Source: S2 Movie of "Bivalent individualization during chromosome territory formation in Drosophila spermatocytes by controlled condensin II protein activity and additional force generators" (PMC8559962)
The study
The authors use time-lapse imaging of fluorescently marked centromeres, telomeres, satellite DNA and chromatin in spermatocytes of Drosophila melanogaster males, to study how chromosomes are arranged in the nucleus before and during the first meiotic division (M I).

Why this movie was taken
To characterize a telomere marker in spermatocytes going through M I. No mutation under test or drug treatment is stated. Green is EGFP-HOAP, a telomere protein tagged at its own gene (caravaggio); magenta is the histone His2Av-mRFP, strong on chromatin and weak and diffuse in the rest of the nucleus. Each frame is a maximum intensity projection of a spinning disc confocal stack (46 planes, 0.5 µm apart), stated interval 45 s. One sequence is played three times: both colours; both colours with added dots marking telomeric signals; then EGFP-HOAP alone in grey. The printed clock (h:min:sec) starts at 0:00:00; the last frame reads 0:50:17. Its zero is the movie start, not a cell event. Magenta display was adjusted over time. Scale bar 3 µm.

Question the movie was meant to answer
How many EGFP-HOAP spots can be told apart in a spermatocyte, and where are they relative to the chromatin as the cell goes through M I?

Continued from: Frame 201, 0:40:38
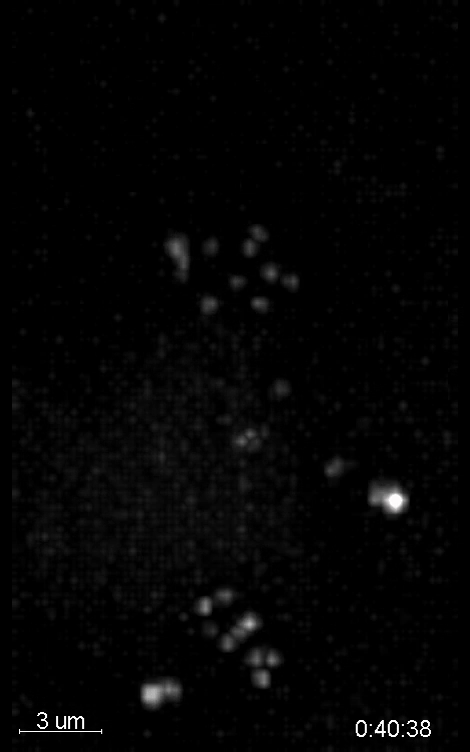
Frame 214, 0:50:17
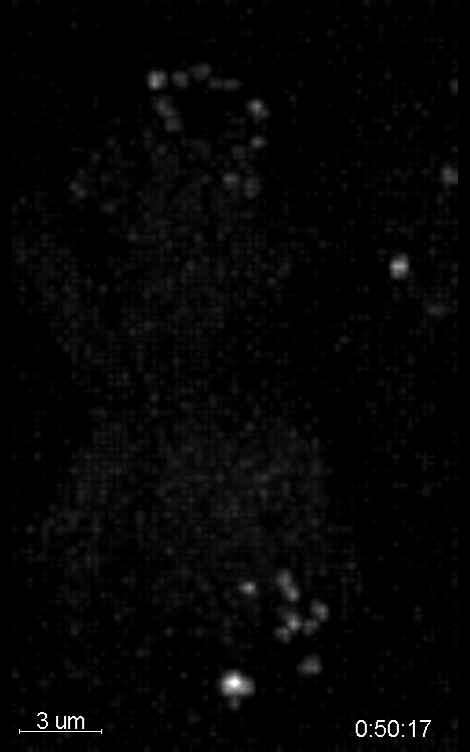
The daughter telophase nuclei finish separating, and the late homolog's telomeres become part of the upper nucleus. The outermost HOAP spots move from about 17 to 22 µm apart but gain little after 0:48:48. The latecomer's four spots close on the upper set by 0:47:19. By 0:50:17 about 12 upper spots outline a mostly HOAP-free centre, fitting telomeres at the nuclear margin, perhaps against a reforming envelope.

The faint HOAP haze narrows to a waist between the daughters from about 0:47:19, probably the cleavage furrow pinching the cytoplasm, although no membrane is labelled.

The bright telomere clusters now behave differently. The upper one opens by 0:42:07 and soon barely stands out, while the lower stays compact, bright and poleward. Clustering therefore seems reversible and not synchronized between daughters.

I count about 21 spots, 12 upper and nine lower, against 16 chromatid ends expected per nucleus. The lower shortfall probably reflects clustering and overlap, since no chromosome is visibly left behind.

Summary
A primary spermatocyte keeps paired homologs as separate bivalents, gathers them on a spindle, then separates them. At 0:00:00 three weakly labelled chromatin territories lie near the periphery of a His2Av-filled nucleus, with HOAP spots in or beside them. Between about 1:29 and 3:43 diffuse His2Av disappears, probably because the envelope becomes permeable. The bivalents condense, move individually, and converge from about 0:10:26 into a cluster by 0:14:54. They stay together through 0:29:47, a metaphase-like wait of about 15 min. Anaphase begins by 0:30:32 and is well under way by 0:31:17, when conjunction has probably been released. In the stretched middle bivalent, HOAP-free tips point poleward and HOAP lies centrally, as expected if centromeres lead and chromosome ends trail. One homolog lags, frees itself by 0:37:59 and touches the upper set by 0:41:42. Chromatin loosens from 0:34:15. By 0:50:17 the daughter sets are about 22 µm apart, and the HOAP haze narrows between them, probably at a cleavage furrow. Times here follow the first play; the replays' clocks read up to 30 s earlier for the same images.

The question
Partly answered. I distinguish about 24–26 HOAP spots in prophase, with up to eight in each major territory, matching one autosomal bivalent with all chromatid ends resolved. Counts fall to about 15–17 in prometaphase (0:09–0:12), recover to 20–22 before anaphase (near 0:17 and 0:28), and are about 25 near 0:41 and 21 at the end. The recoveries favour overlap over telomere loss. All 32 expected ends are never resolved. Spots first lie within and beside territories, then at chromatin margins or briefly just beyond (0:11:55), centrally on a stretched bivalent (0:32:01), and around a HOAP-poor centre in the late upper daughter. Projection and unlabelled centromeres leave chromosome identities unproven.

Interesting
1. The brightest HOAP group has little or no visible His2Av, splits into several spots, and is divided between the poles. Clustered fourth-chromosome telomeres are likely (moderate confidence). In other work His2Av-mRFP does not readily show the fourth bivalent (PMC6538143), and condensation separates it from the X-Y territory (PMC9359577). Ends of the weakly labelled Y or X heterochromatin, or extra HOAP per end, remain possible. A fourth-chromosome DNA label with a centromere marker would test this.

2. At 0:11:55 three HOAP spots lie beyond a bivalent, 1.5–2 µm from its centre and without visible chromatin; they are absent 45 s before and after. Thin arms may swing or be pushed outward, then return, but with one time point, during fast movement, a lag between the two colours is also possible (low confidence). Faster imaging with a brighter DNA label and tubulin, and disabling chromokinesins, would test this.

3. One homolog lags with a faint His2Av thread trailing toward the other set, then joins its own set. The lag is clear; a residual tether is a guess. The study's control cell with labelled centromeres (S3 Movie) shows no such stretched autosomal laggard, so more cells are needed to show whether it is common. Cutting the thread by laser should speed the homolog poleward if it is tethered; labelled conjunction proteins or topoisomerase II could suggest what holds it.

